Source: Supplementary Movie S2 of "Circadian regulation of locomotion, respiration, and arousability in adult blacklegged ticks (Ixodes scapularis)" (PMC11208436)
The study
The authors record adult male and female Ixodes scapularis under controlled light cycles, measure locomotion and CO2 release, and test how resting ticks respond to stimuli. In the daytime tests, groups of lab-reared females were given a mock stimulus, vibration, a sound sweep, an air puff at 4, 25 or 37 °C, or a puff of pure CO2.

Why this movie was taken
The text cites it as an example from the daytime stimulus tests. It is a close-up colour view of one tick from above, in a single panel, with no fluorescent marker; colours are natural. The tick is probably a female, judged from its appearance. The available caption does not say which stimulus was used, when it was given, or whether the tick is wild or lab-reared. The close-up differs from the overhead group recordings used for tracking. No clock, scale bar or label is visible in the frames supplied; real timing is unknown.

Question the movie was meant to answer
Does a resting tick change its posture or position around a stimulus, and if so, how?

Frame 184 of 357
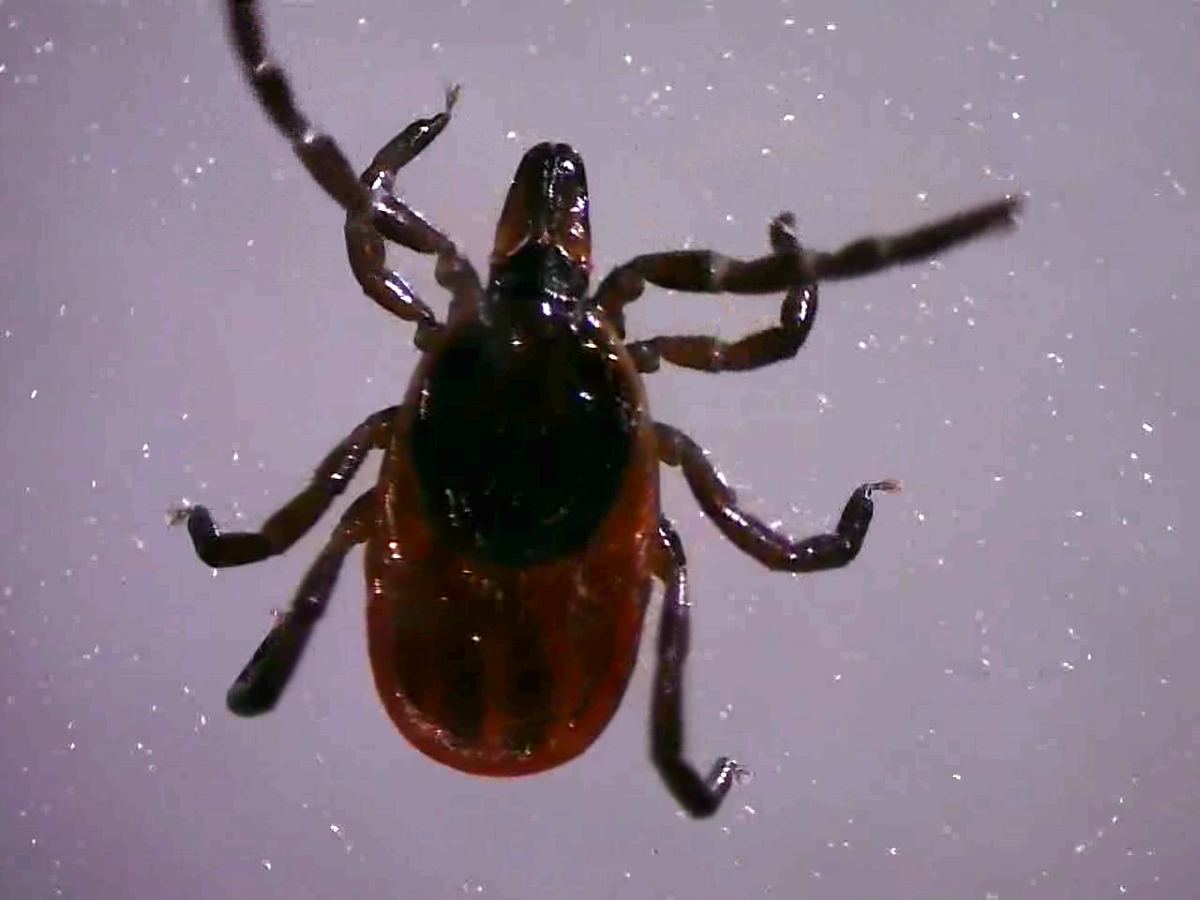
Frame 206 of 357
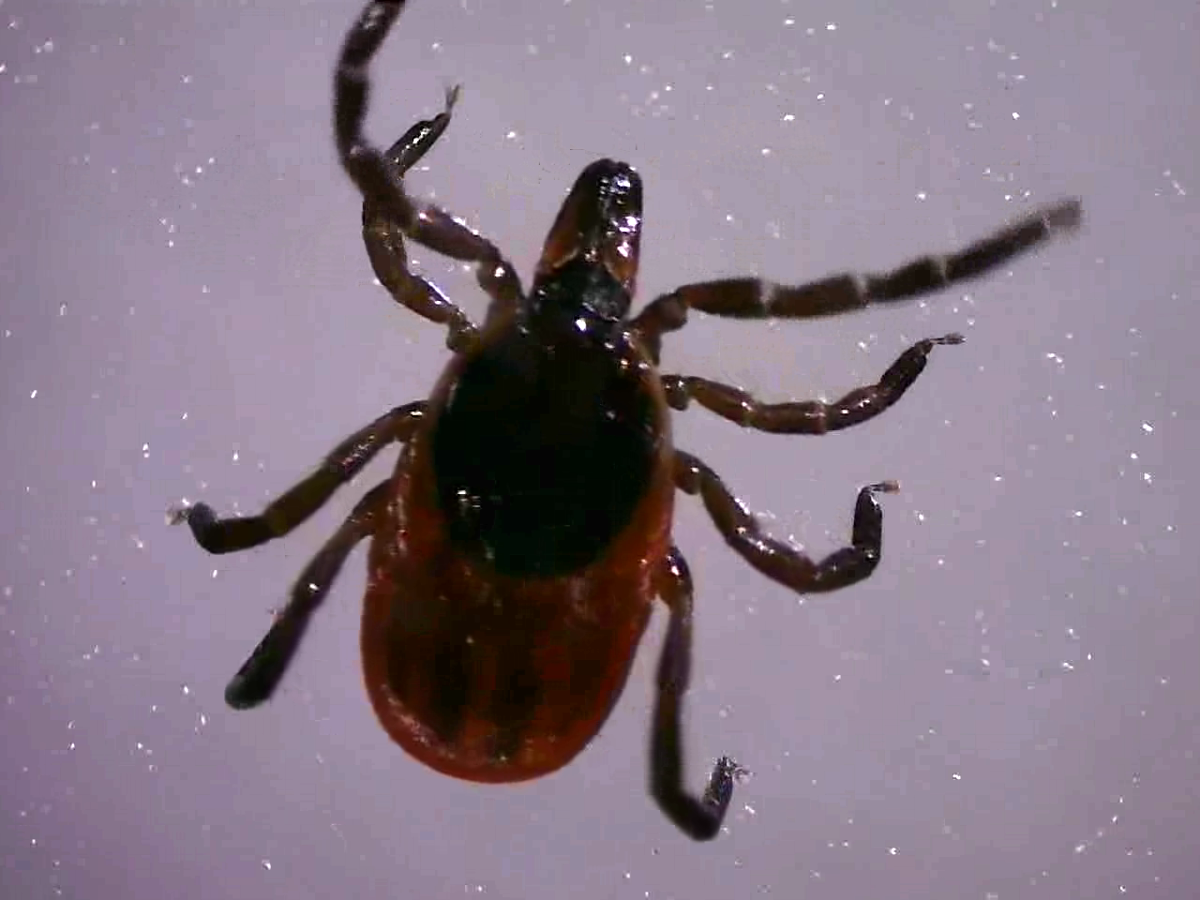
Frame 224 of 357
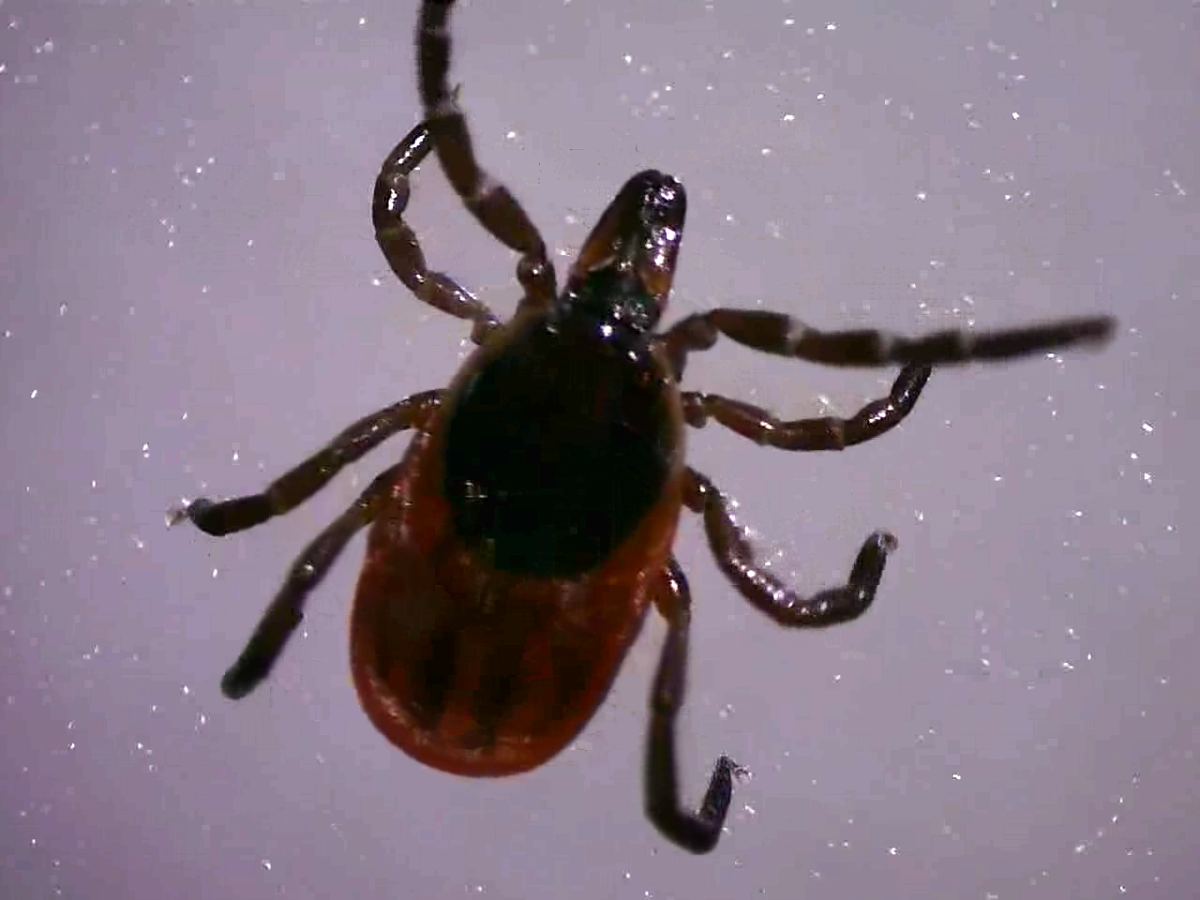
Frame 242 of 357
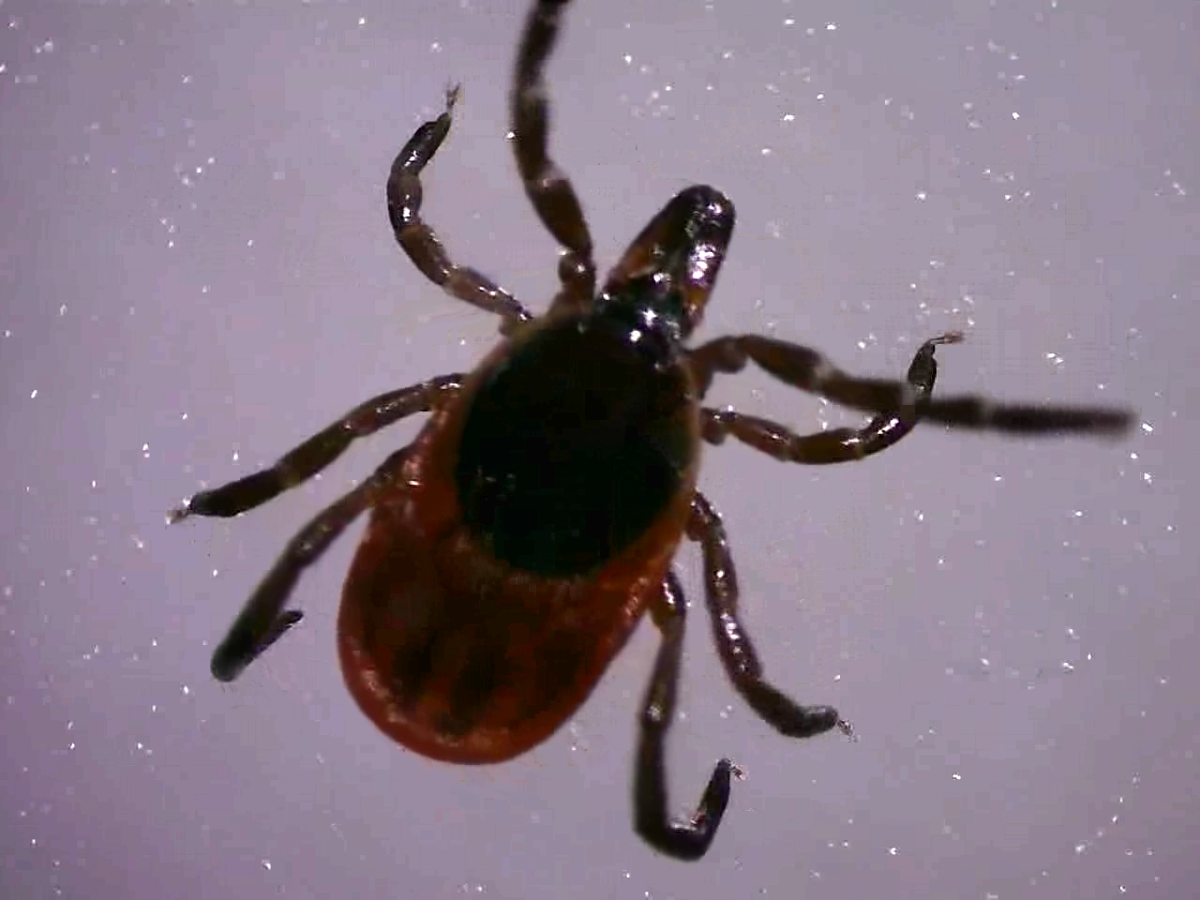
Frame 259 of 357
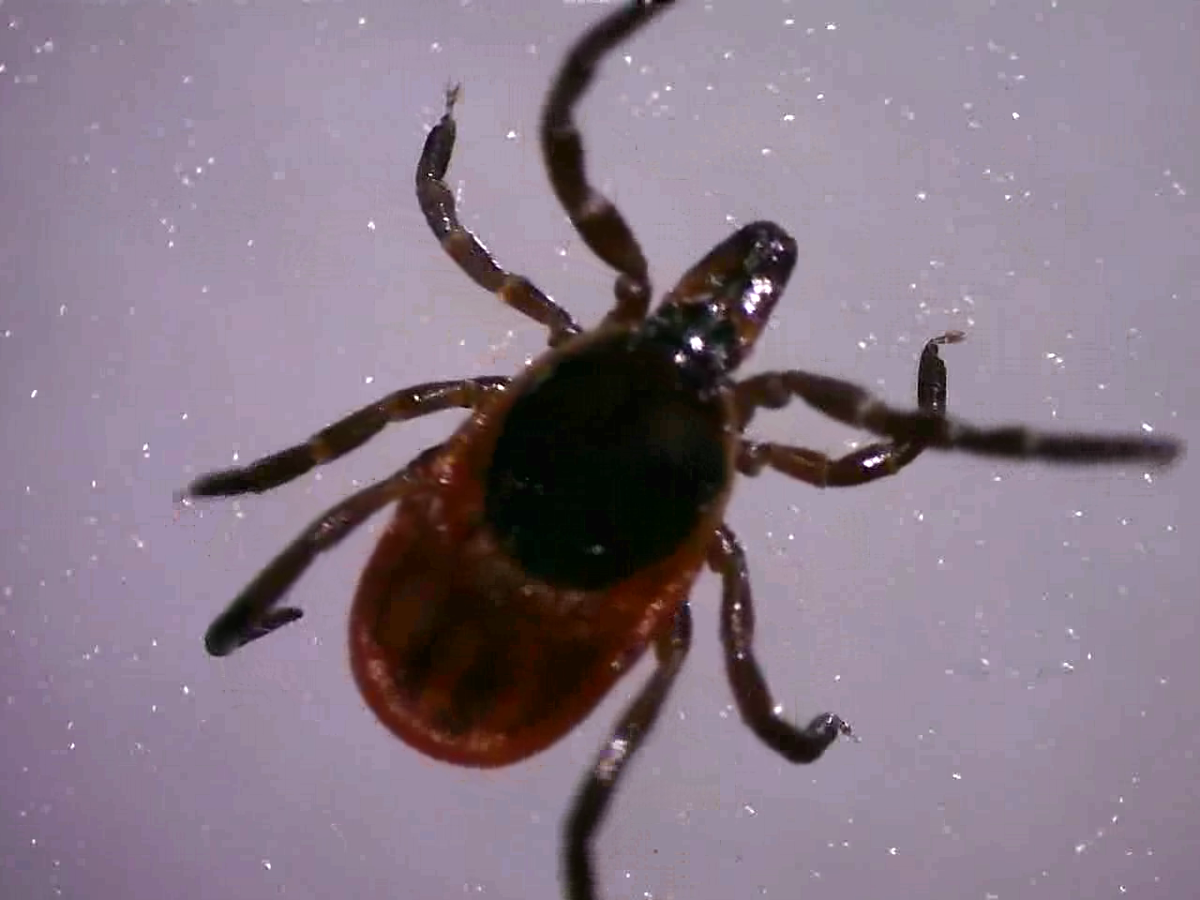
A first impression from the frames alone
Steps travel round the body's perimeter in the same sense as the turn, with one leg skipped. Seen: first steps run right 2, right 3, right 4, then left 3 and left 2. Right feet go backward and left feet forward. The left fourth foot keeps its hold and steps only near 297-308. Viewed from above, the order circles the body clockwise, as does the turn. The notes treat this as two mirrored side rhythms. Inference: one wave around the leg ring of the synganglion, or a mechanical cascade in which each foot steps when rotation overstretches it, would give the same order. The late left fourth foot argues for a load- or stretch-dependent trigger over a fixed sequence. This is one turn in one animal.

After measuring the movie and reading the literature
Turning ticks step in ordered side sequences
In three turns by two roused ticks, legs on the outside of the turn always lifted from back to front and legs on the inside began from front to back but soon lost that order, so that two of the three turns looked roughly like one wave running round the body and one did not.

The step order is real, but its meaning rests on three turns by two animals, and one part of my reading came out against the data: inner legs do not keep a front-to-back order (5 transitions for, at least 6 against).

Seen. With a static camera the breath-roused female turns about 57 deg to her right. Feet first lift in the order right 2, 3, 4, left 3, left 2, then left 4 at frame 296. Four of five legs after the first follow ring order, a 14% chance result. The circuit does not close: right 3 re-steps before left 4 moves, and right 2 overlaps it. Her left legs run 3-2-4-3, a back-to-front cycle entered at leg 3, so no skip is required.

The male in the companion movie provides both directions. In his left turn, left 2 and right 4 lift within about two frames; only three of five legs fit a ring. In his following right turn, right 2, 3, 4 lead, then left 2, 4, 3, so four of five fit. Both right turns therefore resemble the proposed wave, which counts for it; the left turn does not. A left 3 step just before his right turn, if counted, weakens that match.

By side, the outer legs lift back to front in 10 of 10 transitions across three of three turns. This is also the ordinary forward-walking order in insects (abstract), so it is not special to turning. The inner legs open front to back in three of three turns, complete 2-3-4 in two, then lose that order. I favour two side sequences over one wave, but only one turn shows them clearly starting together.

Untested. Cause is not shown. In the female the outer legs lift extended, and left 4, which began tucked, lifts only near full extension (about 250 to 395 px). That fits lift-off by foot position. Against it, the inner legs lift bent; the male's left 4 also starts folded before his right turn but is not late; and his late left-turn lift (about 401) came after rotation levelled off. Positions were measured in one turn only.

The source paper's text passages, Figures 3 and 4, Supplementary Figure S4 and legends report waving then walking, with no step order. The nearest opened paper describes side-specific turning with backward inner steps in stick insects. What is left as new is a small description of swing order in a turning tick. Many more left and right turns with automated foot tracking are needed.

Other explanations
1. One wave round the body: about 15%. For: 4 of 5 legs in ring order in 2 of 3 turns (0.14 each by chance, about 0.02 jointly, in two animals). Against: 3 of 5 in the left turn with L2 and R4 together; displaced leg differs (L4, then L2); inner legs re-step before closure in 2 of 2 right turns. Whether a neural ring is involved is untested.
2. Mechanical cascade with an overstretch trigger: about 15%. For: S2's outer legs lift extended; tucked L4 is late in S2 and, by eye, in S1's left turn. Against: inner R3 and R4 lift bent, with no extension; excursions differ (17-54 deg); in S1's right turn L4 again starts folded but is not late in ring order (431, between R4 and L3).
3. Order arising by chance from resting posture: about 7%. For: few steps, inner order inconsistent. Against: 10 of 10 outer transitions.
4. Artefact: about 1%. Static camera, visible feet.

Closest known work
Nearest opened: PMC4894755 (passages; stick insect). Same: side-specific control in turns, outer legs stepping forward, inner legs forward, sideward or backward. Differs: six legs, tethered. Left as new: a description of swing order in a turning tick.
PMC13723402 (opened, a check, passages): step parameters scale with turn size; inter-leg coordination left to a sequel; cites cockroach rotation (Franklin 1981) and a turning bug (Frantsevich and Cruse 2005), which I could not read and which may be closer.
PMC7205325 (opened, a check, passages): decentralised model giving curve and backward walking; the model gives a possible mechanism, with no tick data.
Abstracts only: PMC4126363, posterior-to-anterior wave in forward insect walking; PMC8450536, direct, retrograde and source waves; PMC7283283, non-standard gait in backward-rolling dung beetles.
No tick gait paper in six searches; the search covers titles and abstracts of open papers only.

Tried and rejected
Sustained inner front-to-back rule: rejected, 5 transitions for and at least 6 against. Single wave as a general rule: fails in 1 of 3 turns. Hind-leg skip tied to the outer side: fails; in S1's left turn the late leg was the inner L4, and it lifted at about 401, after rotation had levelled off, so it may not belong to that turn at all. In S1's right turn the displaced leg was L2. The tucked-foot account fails to predict S1's right turn. S1's L3 also stepped at about 410, just before the right turn, and was not counted as its first lift-off; counting it would weaken the ring order there. S1 yaw in a check was unreliable up to about frame 350; a check used for the turn. S1 after frame 400 was judged by eye, with motion blur and a second tick in view. The first small right sway of S1 (260-300) had too few steps.

